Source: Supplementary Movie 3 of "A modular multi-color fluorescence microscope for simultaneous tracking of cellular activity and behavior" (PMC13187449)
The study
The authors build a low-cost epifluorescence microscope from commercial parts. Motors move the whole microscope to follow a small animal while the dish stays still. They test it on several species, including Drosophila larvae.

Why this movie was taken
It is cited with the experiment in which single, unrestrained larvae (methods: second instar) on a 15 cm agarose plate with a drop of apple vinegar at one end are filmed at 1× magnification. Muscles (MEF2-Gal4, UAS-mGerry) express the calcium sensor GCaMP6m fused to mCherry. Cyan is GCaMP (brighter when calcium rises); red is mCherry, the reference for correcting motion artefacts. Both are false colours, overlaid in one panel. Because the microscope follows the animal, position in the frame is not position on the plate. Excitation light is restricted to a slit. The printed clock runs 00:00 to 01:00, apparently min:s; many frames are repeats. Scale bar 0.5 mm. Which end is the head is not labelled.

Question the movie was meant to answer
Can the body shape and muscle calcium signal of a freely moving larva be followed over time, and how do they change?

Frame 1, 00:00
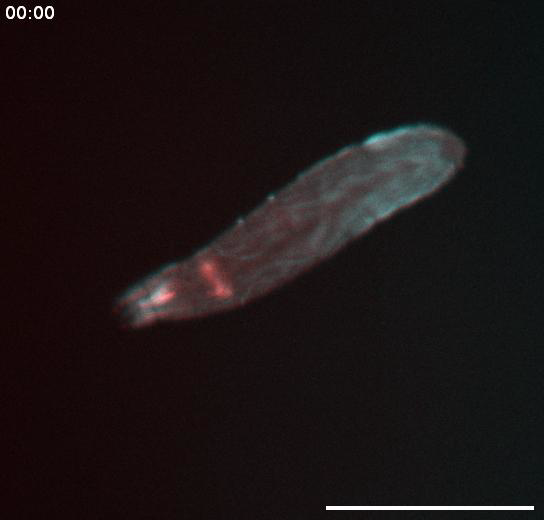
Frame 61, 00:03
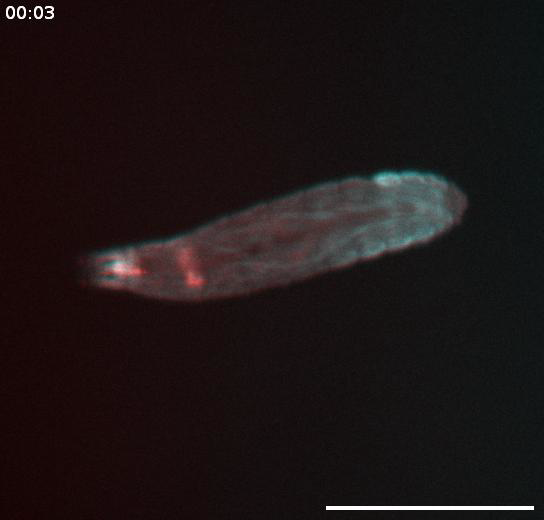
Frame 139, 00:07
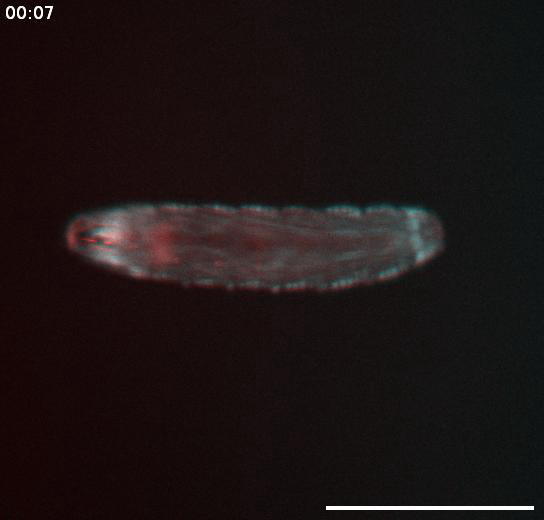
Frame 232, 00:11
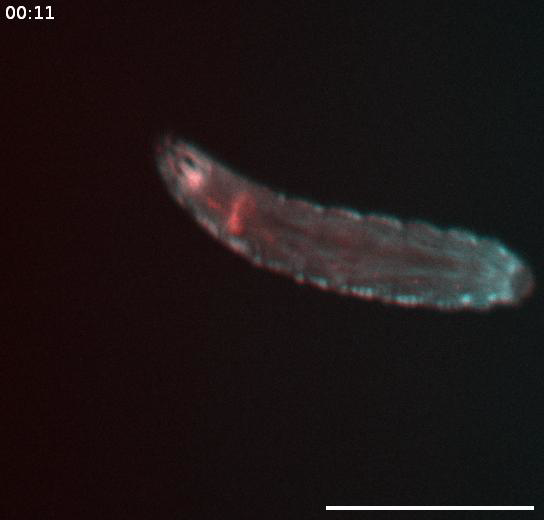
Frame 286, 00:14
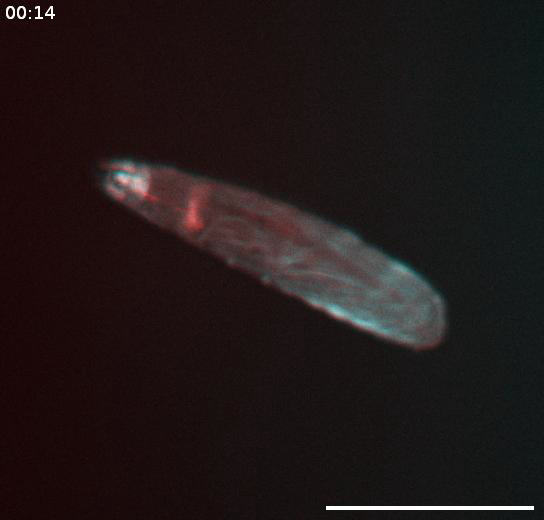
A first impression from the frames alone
Heading follows a sawtooth: slow drift to one side through small bends, then sharp resets to the other side. Seen in frames: by eye, the head-to-tail axis drifts the same way from frame 1 through 137 to 286. The sharp turn at 361-411 then returns it to near its starting angle. It drifts the same way again from about 514 to 970, with small reversals near 667 and 856, and is reset at 992-1039 and again at 1129-1198. The completed large turns (00:18, 00:50, 00:57) all go to the same flank. The sharp sweeps at 00:11, 00:16 and 00:49 go to the other flank and were only partly followed or abandoned. The notes describe each turn separately and miss this minute-long order. Inference: the larva may be holding a preferred heading, for example relative to odour, with a small steering bias corrected by large turns. A handed larva, an uneven substrate or chance could give the same pattern. It assumes the camera translates without rotating.

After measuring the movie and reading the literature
Larva drifts one way, turns the other, twice
During one minute a crawling fly larva twice curved slowly to one side and then turned sharply back, but the third such turn did not fit and a longer movie of the same assay did not repeat the one-sided order, so ordinary crawling and turning is the likeliest reading.

The tests that would decide whether this larva holds a preferred heading cannot be run here: vinegar position and plate path are missing for this movie, and there are no larvae without vinegar. The one direct test available, whether heading returns to its mean more than a random walk does, came out against it (r -0.35 against -0.33, p 0.48).

What is seen is narrower than the reader wrote. Two of three claimed cycles hold, in one larva. Over the first 17 s the axis swings almost linearly from 209 to 150 degrees, and the strong bend at 18 s returns it to 210 by 26 s. A weaker, interrupted drift (210 to 179) ends in a 29-degree turn to the same side (turns visible). The third turn, at 57 s, starts near the mean heading of 192 and ends at the most extreme one, 235. The supposedly abandoned sweep at 11-12 s did shift the axis.

Movie 2, the same assay for about 193 s with printed stage coordinates, validates the posture measure: travel and body angle agree with a fixed camera (resultant 0.995). The relation is a mirror, so true left and right are unknown. Before its coil at 145 s, five of ten large turns go each way, and none of 17 windows has its three largest changes on one side. The one-sided order does not repeat. Movie 3 could not be placed inside Movie 2.

Some measurements go against calling this chance. A run sign-flip test gives p 0.008 and the step distribution is skewed (p 0.0005 to 0.045), though one binning gives p 0.22 and the pattern was chosen after viewing. A further test paired each run's drift with the next turn: opposite in 8 of 10 turns pooled, against about half in shuffled surrogates (p 0.061; 0.083 and 0.091 at other thresholds). Three of the six Movie 2 cases involve drifts of 3 degrees or less.

The ingredients are published: runs curved by small head casts and broken by turns (PMC3923145), large sweeps preceded by smaller opposite ones (PMC5117870), and individual turn bias (PMC9822246). The one possible remainder is sign: published runs and turns tend to share a side. The source figures and supplements show tracks, size and speed, not turn order.

Best reading: ordinary run-and-turn crawling, about 70%. Cause is untested.

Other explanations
1. Odour-driven run curving plus corrective turns: about 15%. For: vinegar assay; runs and turns are odour-aimed in PMC3923145. Against: no vinegar position; run and turn go opposite ways, whereas both should on average favour the odour side; the 57 s turn leaves the mean heading; no restoring tendency.
2. A real drift-then-opposite-turn rule (motor or sensory, heading-holding or not): about 8%. For: 8 of 10 turns pooled. Against: p 0.061; small drifts; published tendency is same-side; no restoring tendency.
3. Fixed handedness: about 4%. For: three large turns on one side; handed larvae are published (PMC9822246). Against: Movie 2 turns 5 of 10 each way; opposite drift is not explained by a single bias.
4. Substrate or light: about 2%. Background roughly doubled at about 21-30 s (red left 24 to 55 grey levels), after the first turn began; otherwise untestable.
5. Camera rotation or splices: about 1%. No identical neighbours among decoded frames; camera fixed in Movie 2; bends accompany heading changes. No stage log for Movie 3 itself.

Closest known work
Nearest: PMC3923145 (2014, opened): runs curve toward odour through low-amplitude head casts and are broken by turns; sides of consecutive runs and turns are correlated even without odour. Same: curved runs, small bends, larger turns. Differs: there same-side is the tendency; here opposite, 8 of 10 pooled turns, not significant. That sign difference is all that is left as possibly new.
PMC5117870 (2016, opened): continuous lateral oscillation; large sweeps preceded by smaller opposite ones. Same: opposite bend before the 18 s and 50 s turns. Differs: within one oscillation, not over 17-23 s.
PMC9822246 (2022, opened): individual larvae show clockwise or counter-clockwise turn bias on uniform substrate. Same: one-sided turns. Differs: 50-min recordings; no opposite drift in the passages read.
PMC10113034 (2023, opened): bending and casting are highly variable, peristalsis more stable within individuals.
PMC4657977 (model combining run bias, casts and turns): search entry only, not opened.

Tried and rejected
Aligning Movie 3 to Movie 2 to recover its plate path: residual SD about 16 deg near real speed, 11.6 deg only with mirroring and 0.3x time, against signal SD 17 deg: no match. First stage-digit reading failed, rebuilt with leave-one-out accuracy 1.0 on 302 glyphs; outliers removed by median filter. First posture-travel comparison assumed rotation only and looked wrong (offset 55 deg); a reflection fixed it. Stride frequency disagreed between length and area (0.225 and 1.0 Hz) and is not used. Movie 2 after about 145 s includes a tight coil where head assignment may slip; the pairing test stops there. Window p values for Movie 2 in a check (two near 0.02) are not interpretable because their three largest changes have mixed signs. The Movie 3 dead-reckoned path assumes constant speed and is not used. The pairing test at 15 deg kept 1 Movie 3 turn and at 20-25 deg kept 2; the 57 s turn is dropped by its minimum run length, though its short run also drifted the opposite way.

